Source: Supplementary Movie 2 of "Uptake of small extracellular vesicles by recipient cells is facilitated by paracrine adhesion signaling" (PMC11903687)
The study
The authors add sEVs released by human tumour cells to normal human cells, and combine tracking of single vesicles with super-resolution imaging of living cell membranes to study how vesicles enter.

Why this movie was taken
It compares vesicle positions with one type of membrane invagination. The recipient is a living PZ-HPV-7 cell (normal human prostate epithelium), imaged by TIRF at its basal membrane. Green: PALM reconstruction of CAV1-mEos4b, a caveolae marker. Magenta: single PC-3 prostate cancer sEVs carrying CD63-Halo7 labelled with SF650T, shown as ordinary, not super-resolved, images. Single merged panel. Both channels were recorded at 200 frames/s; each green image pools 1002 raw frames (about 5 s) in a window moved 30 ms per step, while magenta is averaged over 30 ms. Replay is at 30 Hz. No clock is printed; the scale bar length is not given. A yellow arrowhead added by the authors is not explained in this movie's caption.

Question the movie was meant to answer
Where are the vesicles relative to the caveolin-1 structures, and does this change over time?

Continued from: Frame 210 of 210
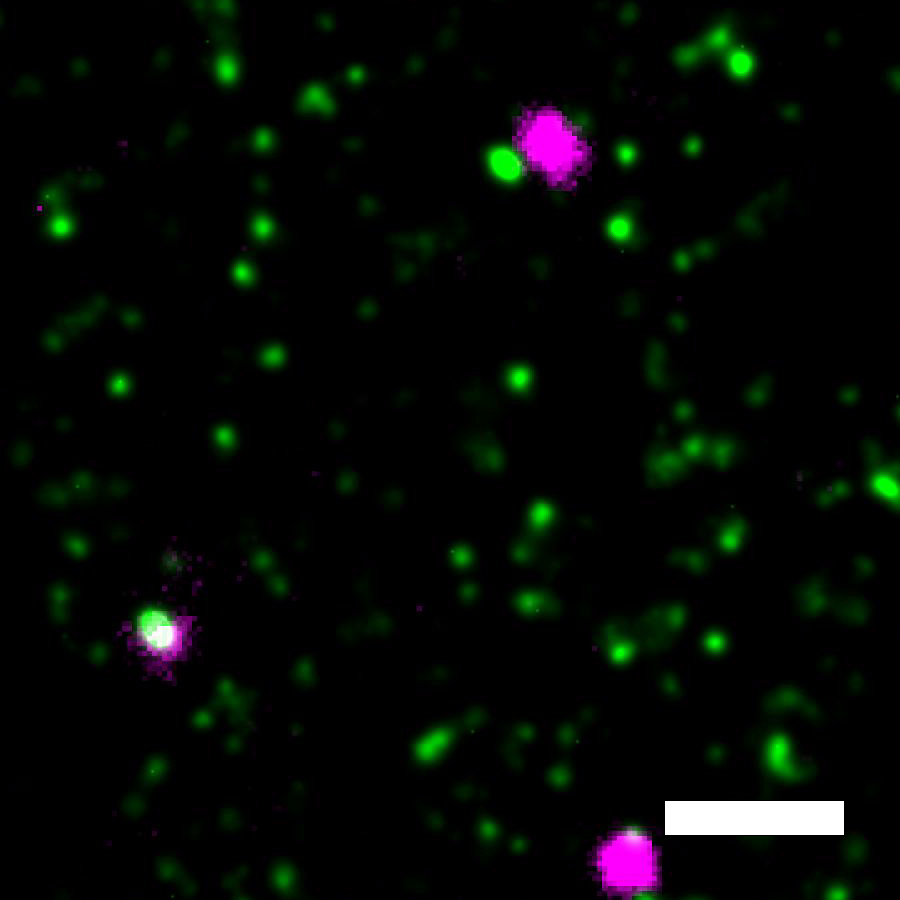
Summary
Tumour-derived sEVs lie at or near the basal membrane of a prostate epithelial cell that carries many CAV1 assemblies. In caveolae, CAV1 and cavins shape membrane into small pits; whether these take up sEVs is the question here. Frames 1-60 are a title card (it gives the bar as 2 µm), so the recording runs from frame 61 (0 s) to 210 (about 4.5 s). Three prominent sEVs stayed held throughout, probably by adhesion to the cell or glass. The arrowhead sEV began about 190 nm from the centre of a strong CAV1 punctum, approached to about 70 nm by frame 118 (1.7 s) and 25-30 nm near frames 141-150 (2.4-2.7 s), then eased back to 100-120 nm. The vesicle made most of the approach, but the punctum's pooled centre also shifted about 125 nm sideways. The largest sEV kept a CAV1 punctum at its rim, about 0.55 µm from its centre, and the third had faint edge contact about 0.3 µm from its centre. The main CAV1 puncta persisted while almost 90% of their raw frames were replaced. I saw no entry.

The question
The movie answers this partly. One of three sEVs overlaps a CAV1 punctum throughout, though it is close enough to touch only in the middle of the movie. The other two merely have CAV1 at their blurred edges; most CAV1 structures have no visible sEV. Relative position changes for the arrowhead sEV: approach, near-concentric register for about a second, then partial separation. This suggests local confinement, not steady capture. The largest sEV's falling overlap reflects dimming, since its distance is nearly constant. By chance alone, a random spot in this field lies within 190 nm of some CAV1 punctum about 18% of the time and within 310 nm about 40%, so the two edge contacts are unremarkable. Within 190 nm of a bright punctum is rarer (about 4%), but one highlighted vesicle cannot show preference. Each CAV1 image averages about 5 s, sEV spots are blurred, and depth is unresolved, so internalization cannot be judged.

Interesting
1. The arrowhead sEV's reversible centring could reflect a flexible tether beside a caveola, or the two moving semi-independently. The third sEV stayed still, so stage drift is not the cause. Confidence is moderate for confinement, low for a tether. Tracking both at higher precision, with integrin or laminin blockade and cholesterol depletion, would test this.

2. Faint CD63-Halo7 signal flickers beside a smaller CAV1 punctum 0.7-0.9 µm from this vesicle, strongest at the start and present to the end. A second, dim vesicle that loses dye fits better than excursions of the main one, which stays put meanwhile. Confidence is moderate. Brighter dyes and a second vesicle label would settle it.

3. Some CAV1 signals reorganize: a punctum below the largest sEV and to its right builds up from about frame 100 (1.2 s) and brightens to the end, while two adjacent patches near the scale bar merge into a crescent, then a compact bright spot with a tail. This might be scaffold assembly or remodelling. Confidence is low, since mEos4b blinking could produce it. Non-overlapping windows, fixed-cell controls and cavin-1 co-imaging would help.

